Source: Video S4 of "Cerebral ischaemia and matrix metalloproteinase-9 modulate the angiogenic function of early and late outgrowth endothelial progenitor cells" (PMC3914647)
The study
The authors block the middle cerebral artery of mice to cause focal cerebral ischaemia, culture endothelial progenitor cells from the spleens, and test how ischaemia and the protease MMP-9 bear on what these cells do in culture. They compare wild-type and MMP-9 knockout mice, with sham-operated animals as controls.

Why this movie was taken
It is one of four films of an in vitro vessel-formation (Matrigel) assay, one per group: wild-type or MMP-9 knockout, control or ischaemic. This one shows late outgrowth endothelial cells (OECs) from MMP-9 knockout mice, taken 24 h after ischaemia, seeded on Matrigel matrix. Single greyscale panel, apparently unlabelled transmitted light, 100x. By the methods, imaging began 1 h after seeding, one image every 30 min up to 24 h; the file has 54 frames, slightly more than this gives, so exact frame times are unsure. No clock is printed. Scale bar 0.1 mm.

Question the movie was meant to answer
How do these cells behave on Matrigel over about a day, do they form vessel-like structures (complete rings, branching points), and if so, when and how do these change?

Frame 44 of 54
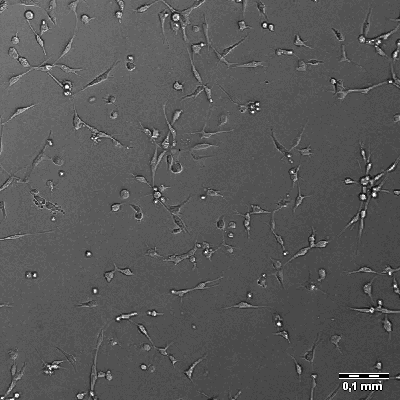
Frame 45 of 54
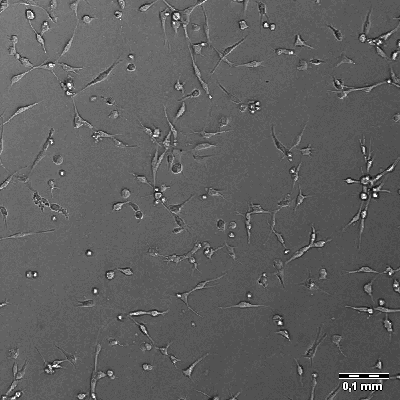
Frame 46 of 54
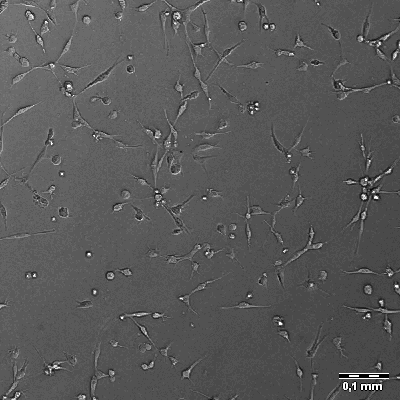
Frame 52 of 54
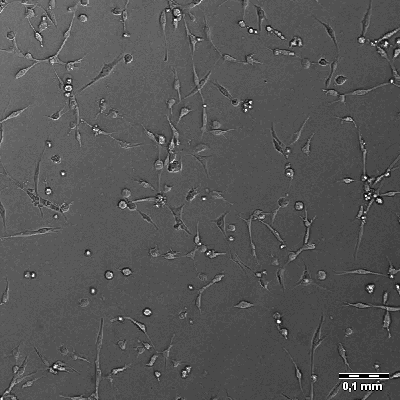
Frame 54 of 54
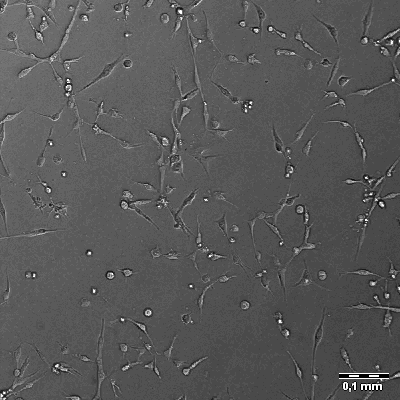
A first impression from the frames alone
Several wall cells of the near-ring round up, and one long-rounded cell sits at the unclosed gap. Seen: a spiky spread cell at the top by frame 47 appears to be replaced by a smooth round cell at frame 49 that stays round to frame 54, beside the remaining gap. A wedge cell at the upper-left corner is round at frame 50, lobed at 52 and flattened again at 54. Another top cell looks round at 52 and spread at 54. Inference: ring closure may be limited by wall cells temporarily leaving the spread state, probably to divide, rather than by lack of reach. The gap narrows as the round cell sits there, so closure might have followed after the film ended.

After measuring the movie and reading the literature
Ring-wall cells round up; division mostly unproven
Four cells in or beside an almost-closed ring of blood-vessel-forming cells rounded up late in the film and one of them looks as if it divided, but nothing shows that rounding is what keeps the ring open.

First, what is missing. Mitosis is judged from shape, without a nuclear marker; whether division affects ring closure needs a division blocker; and there is one near-ring, with the film ending while one cell is still round.

The first reader saw real events. Four cells in or beside the near-ring round up in frames 49-54. The cell beside the upper gap is spiky to frame 48 and round for the last six frames. It can be followed, so it is not a passer-by, but it lay beside the wall. The upper-left cell is round at 50-51, lobed at 52 and flatter later. The top-left cell rounds and respreads. A bottom strand cell rounds at 52-54. Drift and an earlier brightness step do not explain this.

Are these divisions? None of the four shows two clear daughters; one is lobed. The movie does show that rounding can mean division: beside the ring, one cell rounds, becomes two and respreads as the outer left strand, and a second, less clear case seems to supply the left wall. But of 14 hand-picked rounding cells, 7 split, 6 did not within view and 1 was unclear. So the upper-left cell probably divided, and the top cell may be in prolonged mitosis, arrest, retraction or early death.

Does rounding hold the ring open? This is untested, and what can be seen speaks against it. The gap existed before the top cell rounded and narrowed while it was round (by eye; the automatic measurement failed). A second gap was open before any cell rounded at it. In wild-type ischaemic cells, 3 of 9 strips show junction or strand cells rounding and respreading with the network still joined.

Two of my own leads did not survive. A late rise in round cells depended on the template; what remains is a higher number in this one film at frames 49-54, and it also began with the most cells. Long rounding and three-body splits also occur in wild-type films. No genotype or ischaemia effect is claimed.

The paper counts rings and branching points; the text read and Figures 3-5 do not mention rounding or division. Figure S4 could not be opened. Endothelial cells rounding to divide in forming vessels are known from zebrafish. What is left as new is small: these mouse cells also divide on Matrigel, where human umbilical cells were reported to divide minimally.

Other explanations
1. Top cell dying or detaching. For: six round frames with no split; track 50 elsewhere shrinks to a bright dot; serum-free basal medium. Against: size and texture kept to frame 54; B and C split after about eight round frames. About 0.3.
2. Retraction without division. For: 6 of 14 rounding cells do not split within the strip and H respreads as one; the ring's top-left cell respreads by 54 with no second cell seen; WT control track 34 is a strand cell that stays rounded for several frames with no visible split. Against: lobed stage of the upper-left cell. About 0.3 for the top cell; favoured for the top-left cell.
3. A passing cell. Against: continuous position. Below 0.05, although it was beside the wall and not in a strand.
4. Focus or illumination. For: brightness step at 44-45. Against: it precedes the event, and neighbours stay spread. Below 0.03.
5. Poor reach or connectivity explains the open ring. For: slow climb of the right tip; second gap open without a round cell; fewer rings in these cells in the paper. About 0.6, inferred, from one near-ring; reach itself was not measured.

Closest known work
Nearest: PMC4610218 (passages opened): zebrafish endothelial cells, including tip cells of growing vessels, round up and divide while the vessel forms. Same: rounding for division within a forming vessel. Differs: in vivo, with markers. Left as new: only that mouse OECs on Matrigel do this, in 2 of 3 other movies as well as here.
PMC3013101 (passages opened): human umbilical vein cells on Matrigel, minimal proliferation, tubes made mainly by stretching. Same assay; here cells visibly divide.
PMC3382600 (passages opened): confined HeLa cells with delayed mitosis and three to five daughters; resembles the long rounding and three-body splits, cause not tested here.
PMC9600603 (passages opened): gene expression on Matrigel versus dividing or migrating cells; nothing on ring closure found.
PMC3208627 (abstract only): multipolar mitosis in tetraploid cells; a lead, not tested.

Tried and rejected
Late rise in rounding special to this movie: my first count (2 at frame 27 to 11 at frame 51) used a template from this movie's own top cell. Repeated with templates from other movies, the excess over the other films holds but the rise disappears with one of them, so it is withdrawn. Long rounding and three-body splits as special to this movie: also seen in WT films, withdrawn.
Rounding concentrated at the ring: 6 of 55 detections in frames 49-54 lie in the ring box, which holds 5.2-5.9% of the textured area; these are only two cells seen repeatedly, so no enrichment is claimed.
Automatic gap width failed: masks merge. Automatic tracks at threshold 0.5 (112 here; 45, 24, 26 elsewhere) include many spread cells and were used only to pick cells by eye, so the split counts are not rates. At 0.6 the detector finds 49 round cells in frame 1, well under those visible, so counts are lower bounds.

